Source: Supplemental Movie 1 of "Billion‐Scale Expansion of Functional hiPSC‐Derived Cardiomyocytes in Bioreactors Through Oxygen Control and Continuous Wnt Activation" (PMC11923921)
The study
The authors differentiate human induced pluripotent stem cells (hiPSC) into cardiomyocytes (hiPSC-CM) in 6-well plates by switching Wnt signalling on (CHIR99021) and then off (Wnt-C59). They then culture these cells as monolayers or as suspended aggregates and test how CHIR99021 and oxygen level affect them.

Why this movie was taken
It documents the starting material, the hiPSC-CM culture at the end of differentiation (about day 11), before the cells are dissociated and moved to the next culture step. It is a single greyscale panel that appears to be transmitted light, with no fluorescent marker. Which of the three hiPSC lines is shown is not stated. The dark rounded structures in the field are not named by the paper. Scale bar 200 µm. No clock is printed and the frame interval is not given; many frames in the file are repeats.

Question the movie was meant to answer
What does the culture look like at the end of differentiation, and does anything in the field move or change over time; if so, where, how much and with what timing?

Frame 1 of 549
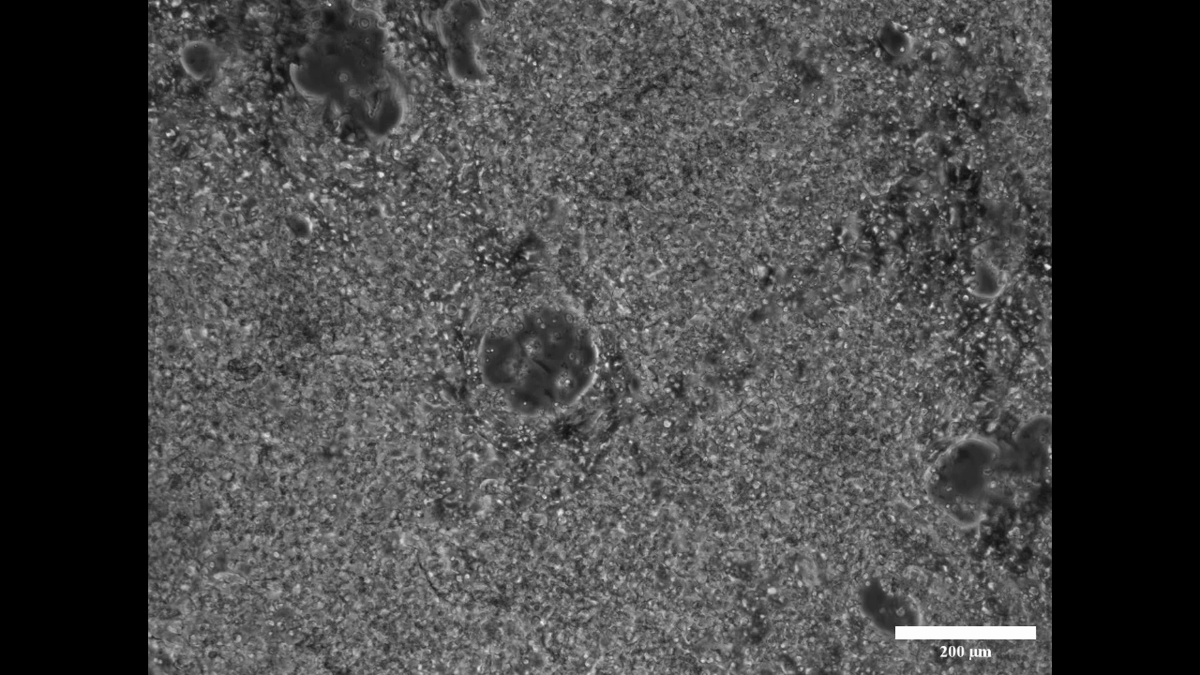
These cells are hiPSC-derived cardiomyocytes around day 11, after CHIR99021 drove Wnt-dependent mesoderm induction and Wnt-C59 then blocked Wnt signalling to favour cardiac fate. In such cultures generally, spontaneously depolarising cells trigger calcium entry and release from the sarcoplasmic reticulum, the sarcomeres shorten, and gap junctions carry the impulse to neighbours, so that a connected sheet can contract together. The movie tests whether this sheet moves, and whether any movement is local or shared, before the cells are dissociated.

Here the cells have formed a dense, essentially confluent layer: fine granular texture fills the field and individual borders are hard to resolve, as expected of packed, partly multilayered cells. Small refractile bodies, probably rounded or dying cells and debris, gather in the looser, darker region toward one side. Several smooth, dark structures with bright rims interrupt the layer; the central one is about 165 µm across and contains small rounded bodies. They could be fluid-filled blisters, gaps in the sheet or raised non-myocyte tissue, and transmitted light alone cannot decide. Their sharp edges should make useful landmarks for any pull by surrounding cells. Without a cardiac marker, purity is unknown, and one still frame cannot show whether the sheet beats.

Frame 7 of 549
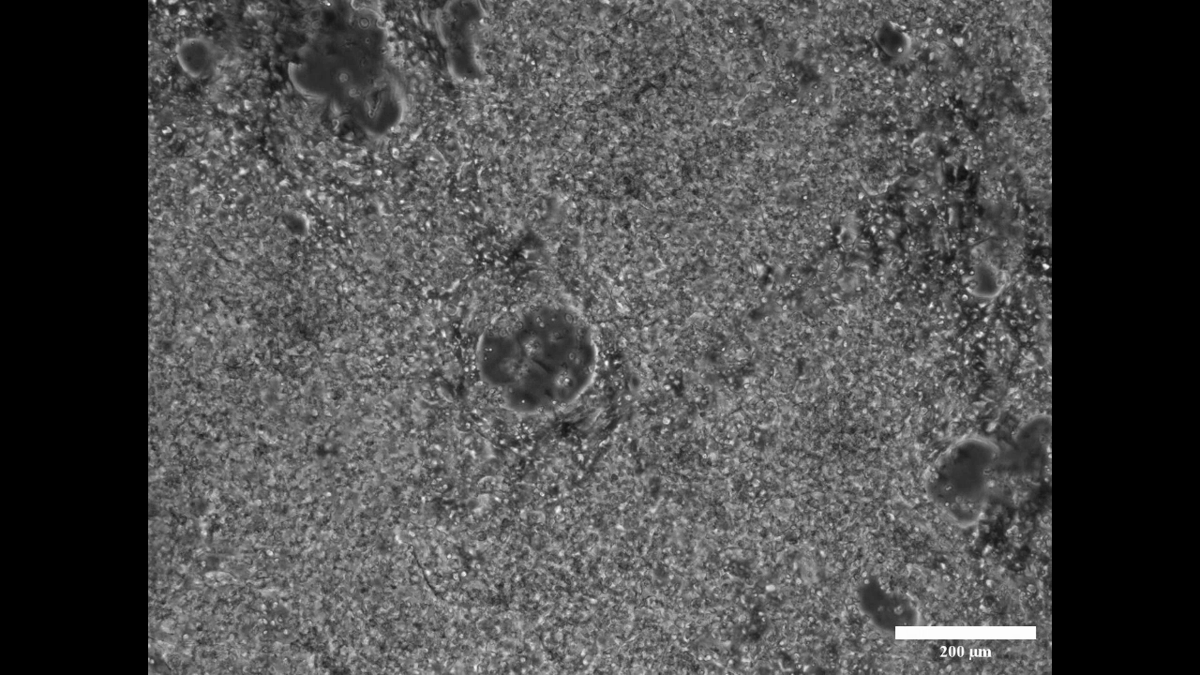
The sheet makes its first movement, most likely the elastic recoil that ends a beat already under way when recording began. The tissue holds still through frame 5, then shifts in a single step by frame 6 and stays displaced in frame 7. Since frames are repeated in this file, the step shows only that the shift was abrupt, not how long it took.

The displacement is uneven: cells and small dark structures at the upper left and left of the central structure move about 5-7 µm up and leftward, the right-hand tissue moves about 3-4 µm leftward, the central structure moves 2-3 µm, and the small structure at the lower right barely moves. That gradient argues against stage drift and for deformation of a connected layer. Left of the central structure, a dark curved patch fades and a spot below it sharpens, so cells there probably shift in height as well.

The moving cells show no streaking, which suits slow relaxation as calcium is cleared better than the fast stroke of sarcomere shortening. One step cannot prove this, and the start of a contraction or passive pulling by myocytes outside the field is also possible.

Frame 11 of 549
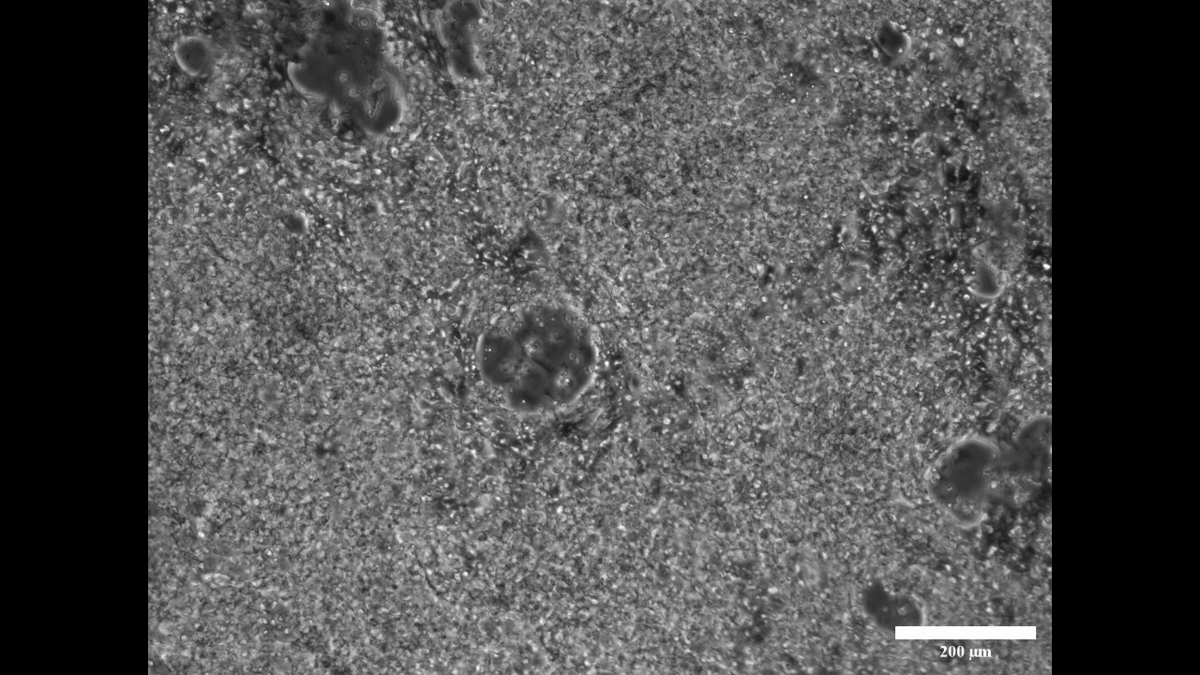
A contraction is now starting at the lower right, while the upper-left side is still finishing its earlier leftward shift. After holding still through frame 9, the tissue changes in one step at frame 10 and stays displaced in frame 11. The small dark structure at the lower right, nearly still in the previous step, moves about 5-8 µm, mainly rightward, with surrounding cells moving down and to the right. Their texture smears into diagonal streaks, so these cells moved during the exposure, as expected of a fast stroke. The larger neighbouring structure shifts only about 2 µm and the central one less, while the upper-left structures creep a further 2-3 µm up and leftward and keep their sharp texture.

Opposite corners therefore move in opposite directions within one step, which stage drift cannot produce. The simplest reading is that the lower-right myocytes, or others beyond that edge, are shortening while the upper left is still relaxing. A conducted impulse, a local pacemaker focus or pulling from outside the field could each put the lower right first; without a calcium or voltage signal, these remain guesses.

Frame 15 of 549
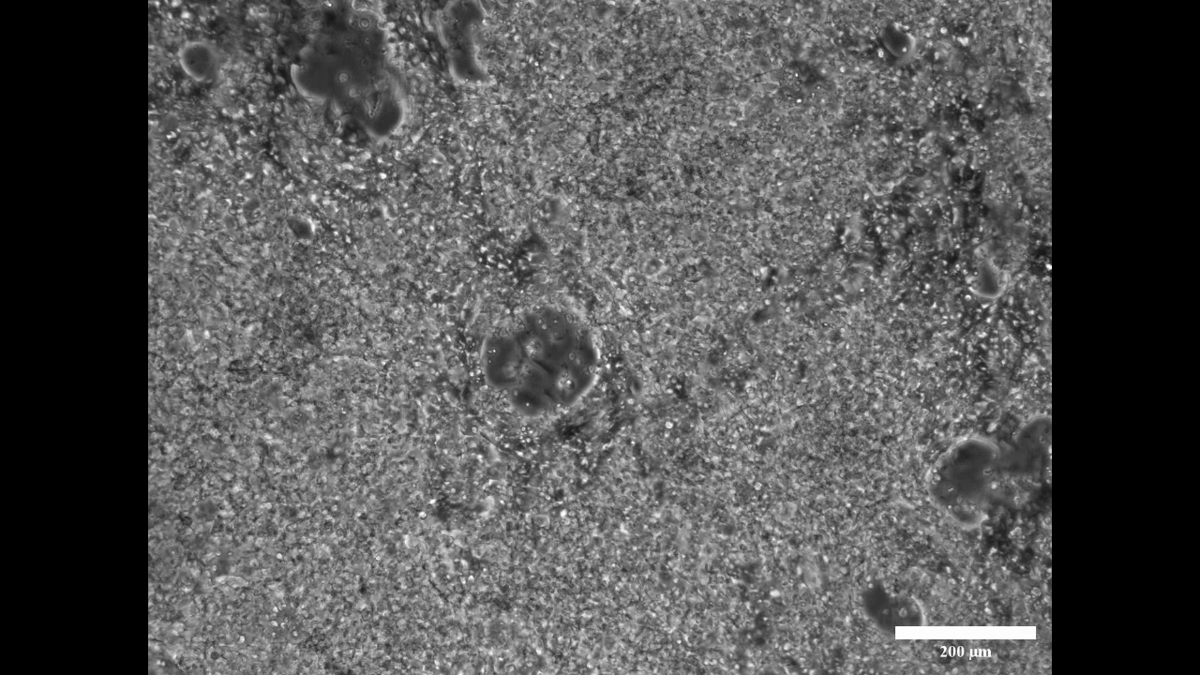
The contraction has now reached the left and upper-left side of the sheet. By frame 14 the small upper-left structures and the cells left of centre have moved about 10-12 µm down and rightward, reversing their earlier drift, and they hold there in frame 15. The right-hand tissue also shifts about 7 µm rightward. The lower-right structure, which moved one step earlier, is still displaced, although the diagonal smearing around it has cleared, so those cells have probably finished their fast stroke. Some streaking now appears in the left-hand tissue instead.

Lower-right tissue thus moves first and the left follows in the next distinct image, all in a rightward or down-and-rightward direction. An impulse spreading between coupled myocytes would explain this order; so would left-hand tissue being dragged by cells that shortened earlier. The dark curved patch left of centre returns and the spot below it blurs, so cells change height as they move.

The central structure's left edge moves about 6-8 µm but its right edge only about 3-4 µm, so it narrows slightly: the strain passes through it unevenly.

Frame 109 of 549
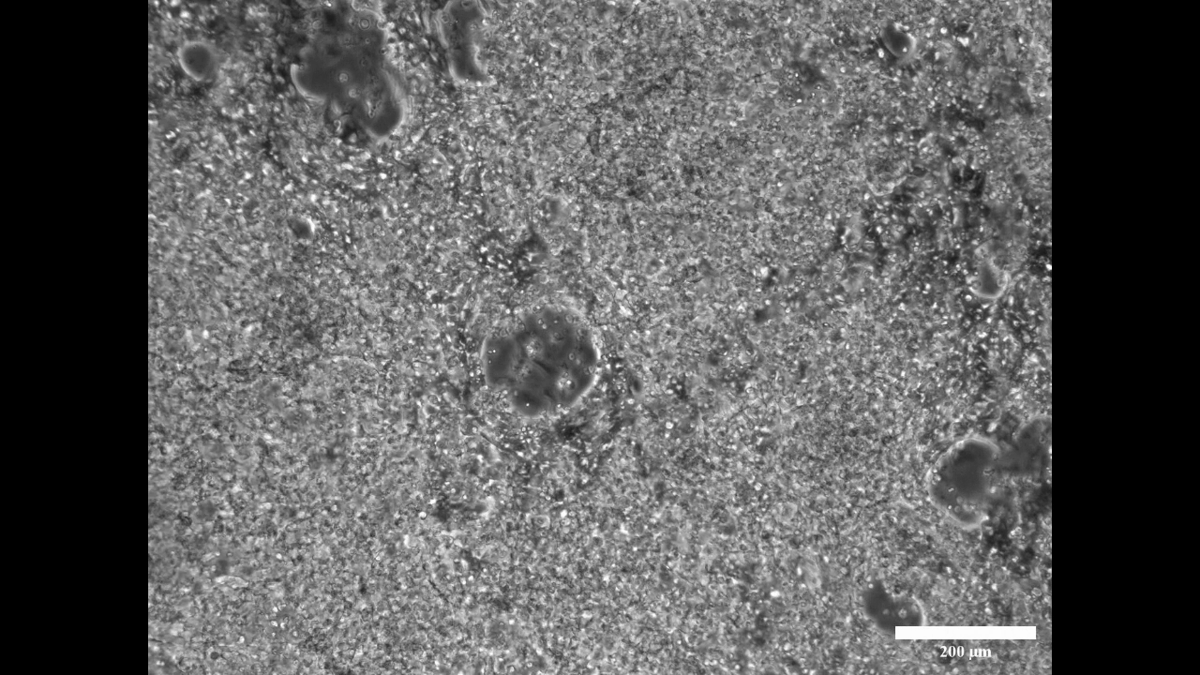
The sheet keeps beating with the same spatial pattern and shows no lasting change: at frame 109 the upper-left, central and lower-right structures lie within about 2 µm of their frame 15 positions, six beats earlier. In the latest beat, upper-left tissue and the cells left of centre recoil up and leftward in stages from frames 97 to 105. Lower-right tissue then starts the next contraction, moving down and rightward by frame 105, and the left side follows by frame 109. The dark curved patch again fades during recoil and reappears with contraction, so the height change recurs too. One beat spans roughly 16 file frames, which gives no rate in seconds.

The two directions differ in speed. Cells left of centre smear at frame 93 while moving rightward but stay sharp during the leftward drift, and over the beats so far the rightward stroke takes under a fifth of a beat against roughly two fifths for the return. This fits fast sarcomere shortening and slower recoil as calcium is cleared.

A regular pacemaker focus driving calcium cycles through gap-junction-coupled myocytes probably underlies this reproducibility.

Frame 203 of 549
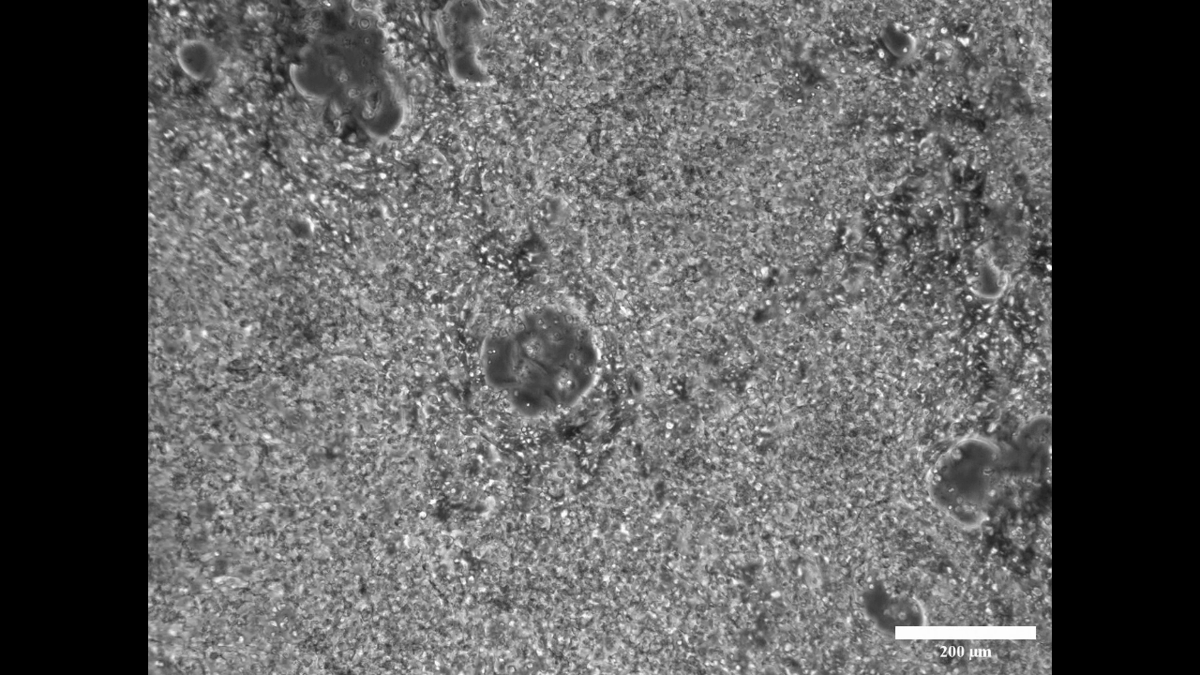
The sheet is still beating steadily, with no sign of fatigue, detachment or remodelling: the upper-left, central and lower-right structures lie within about 3 µm of their frame 109 positions. The latest beat again spans roughly 16 file frames. The dark curved patch left of the centre fades around frames 195-199 and is back by frame 203, so the change in cell height also recurs.

The beat stays asymmetric. Cells left of the centre smear diagonally at frames 187 and 203, during the rightward stroke, but stay sharp during the slow leftward drift between. From frame 199 to 203 the central structure's left edge moves about 7-9 µm down and rightward, its right edge about 4-5 µm. The fast stroke is probably shortening after calcium release, and the slower drift elastic recoil as calcium is cleared.

A rounded body, about 13 µm across and so cell-sized, has come into view at the upper rim of the large lower-right structure since about frame 181. It is probably a loose or dead cell, not new growth.

Coupled myocytes with a regular pacemaker would explain the stable beat, although movement alone cannot locate the focus or show whether the dark structures contain contracting cells.

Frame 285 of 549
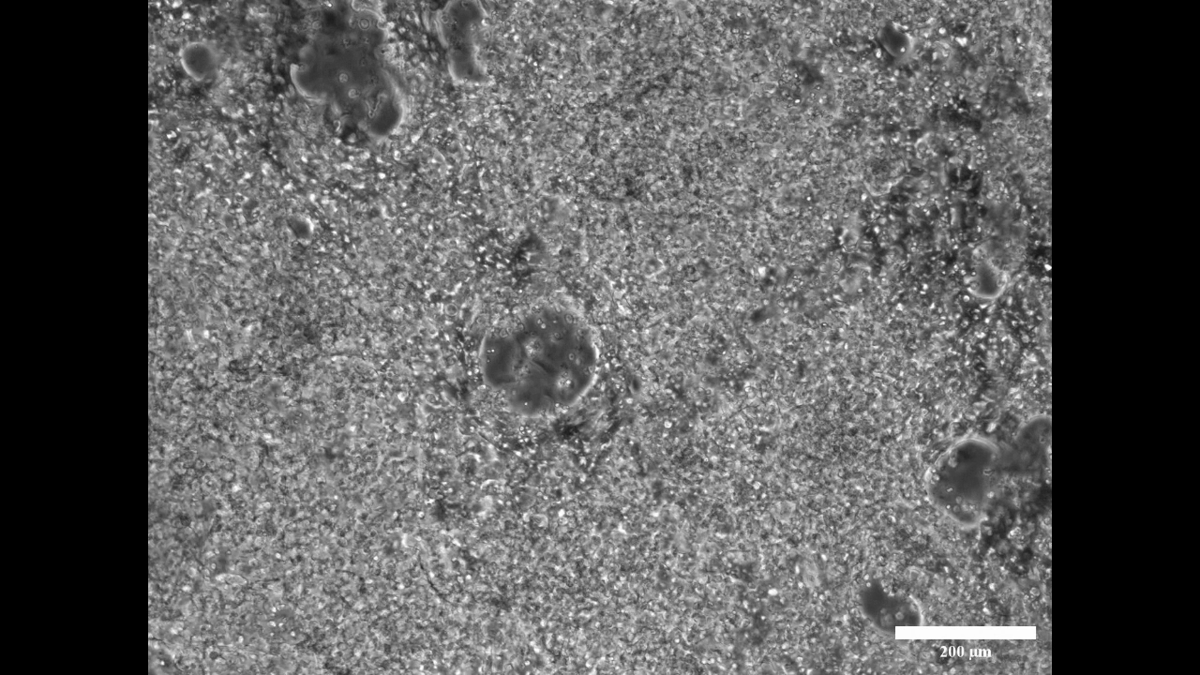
The sheet is still beating, with no lasting change after roughly five more beats. All the dark structures keep their places to within about 5 µm of frame 203, no more than they travel within one beat, and no gap or detached edge has opened. Attachment and mechanical coupling therefore seem intact.

In the latest beat, cells left of the central structure recoil about 10 µm left and upward from frames 269 to 277 and are largely back by 285, again about 16 file frames. Tissue beside the central structure smears diagonally at 281-283, as the stroke arrives there, but stays sharp during the leftward drift; lower-right tissue is by then already fully displaced. Over the beats so far the stroke takes about a sixth of a beat and the recoil about two fifths, and the lower right leads the upper left by roughly a fifth of a beat. This fits rapid sarcomere shortening after calcium release, then slower recoil, although passive dragging by earlier-shortening myocytes could account for the left-hand delay.

The rounded body at the large lower-right structure has drifted about 8 µm along and off its rim without returning between beats, so it is not attached to the contracting layer.

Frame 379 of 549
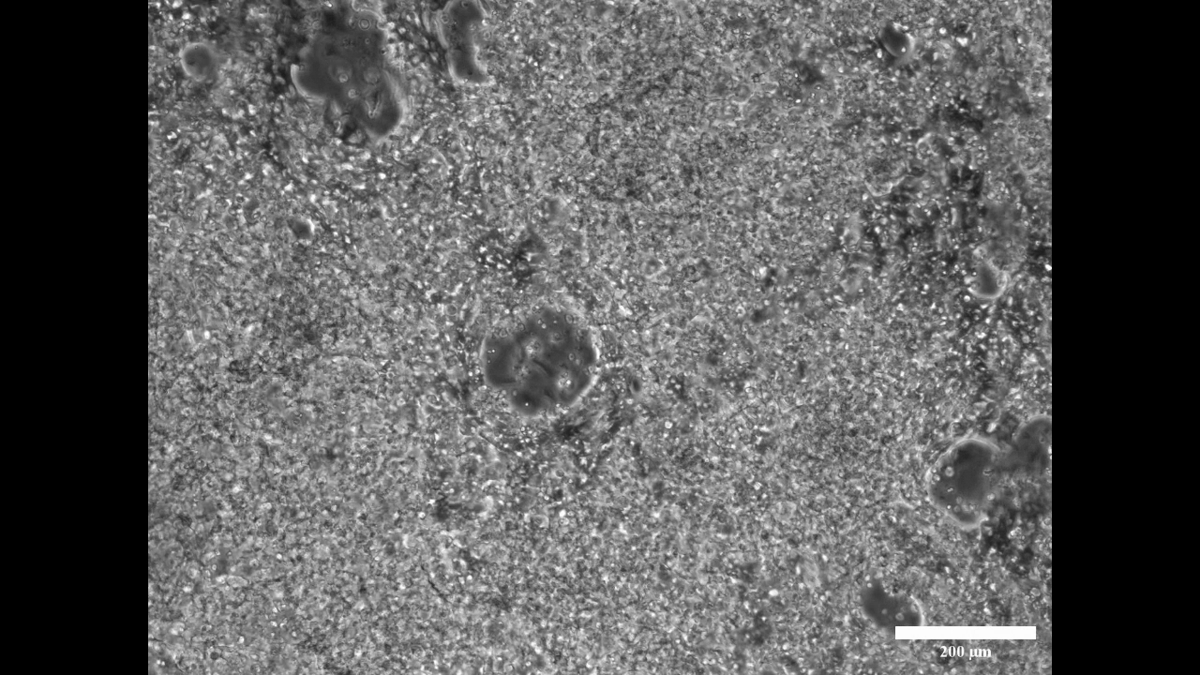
The sheet is still beating at much the same pace, and the culture has not remodelled over roughly six more beats: the dark structures lie within about 5 µm of their frame 285 positions, with no new gap, detached edge or loss of cells. The sampled beat again fits about 16 file frames. Cells left of the central structure recoil about 10 µm leftward and upward between frames 363 and 371, stay there through 377 and are back by 379. Lower-right tissue moves rightward by frame 375 while the left side is still at its leftward limit, so the lower right again contracts first and the left follows in the next image.

This order and the short return fit a fast stroke and slower recoil, with an impulse or a pull reaching the left late.

Over the large upper-left structure, two blurred, ring-like bodies drift steadily down and leftward from about frame 306 to 379, and the cell-sized body in the large lower-right structure has moved about 14 µm the same general way. None swings back with the beat, so these are probably rounded cells or debris floating in the medium above the sheet, and they report nothing about contraction inside the structures.

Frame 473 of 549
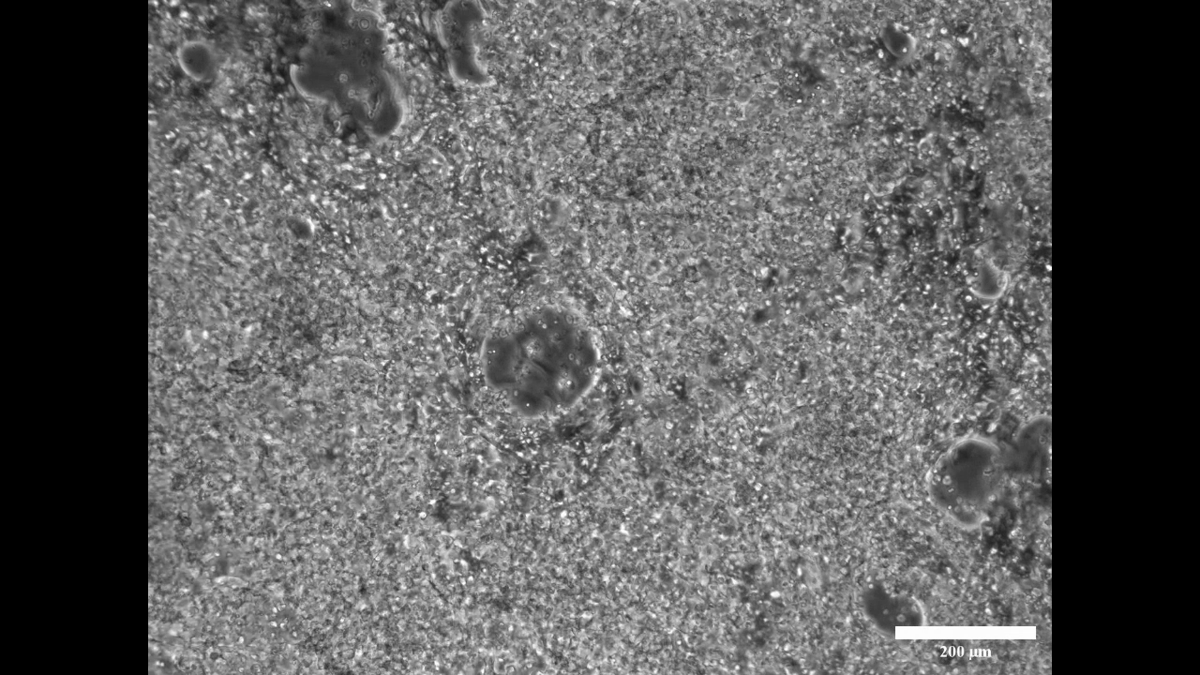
The sheet is still beating with the same spatial pattern, and about six more beats have left it without a new gap, detached edge or visible cell loss. The dark structures lie within about 5 µm of their frame 379 positions, so attachment and mechanical coupling appear intact as the recording nears its end.

In the latest beat, which again spans about 16 file frames, cells left of the central structure recoil leftward and upward between frames 461 and 471 by up to about 10 µm, then are back by 473. The dark curved patch fades by 465 and returns with them. Their texture is streaked at frame 457, about one beat earlier, and again toward the left edge at 473, both during the rightward stroke. This again favours rapid shortening after calcium release, followed by slower recoil.

The blurred bodies over the large upper-left structure have drifted on down and leftward and are no longer distinct over it, and the body in the lower-right structure has moved about another 10 µm. Such one-way drift, indifferent to the beat, marks them as loose cells or debris in the medium; the structures themselves show no growth or remodelling.

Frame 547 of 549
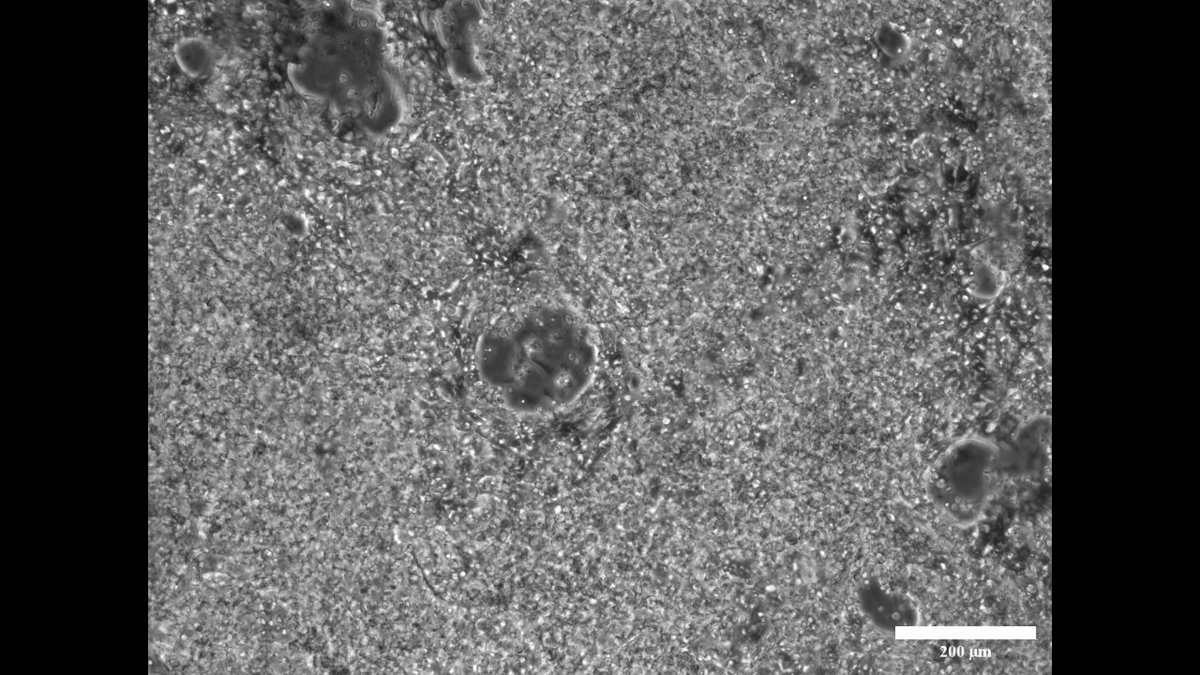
The sheet is still beating regularly at the end of the recording, with no visible cell loss, detachment or new gap. Frames 473 and 537, four 16-frame beats apart, catch nearly the same phase: cells left of the central structure return to within about 3 µm. The offset of about 10 µm leftward and upward there at frame 547 is therefore beat phase, late in recoil, not drift.

Lower-right tissue shifts about 6 µm down and rightward by frame 533 while cells left of centre remain at their leftward limit; those cells jump right between 535 and 537, then move back by 547 as the dark curved patch fades. The lower right therefore still leads and the left follows, with a fast stroke and a slower recoil, as at the start.

Conduction through gap junctions could explain the delay, as could left-hand tissue being dragged by cells that shorten earlier; movement alone cannot locate the pacemaker. The culture appears mechanically coupled before dissociation, though cardiomyocyte purity remains unknown.

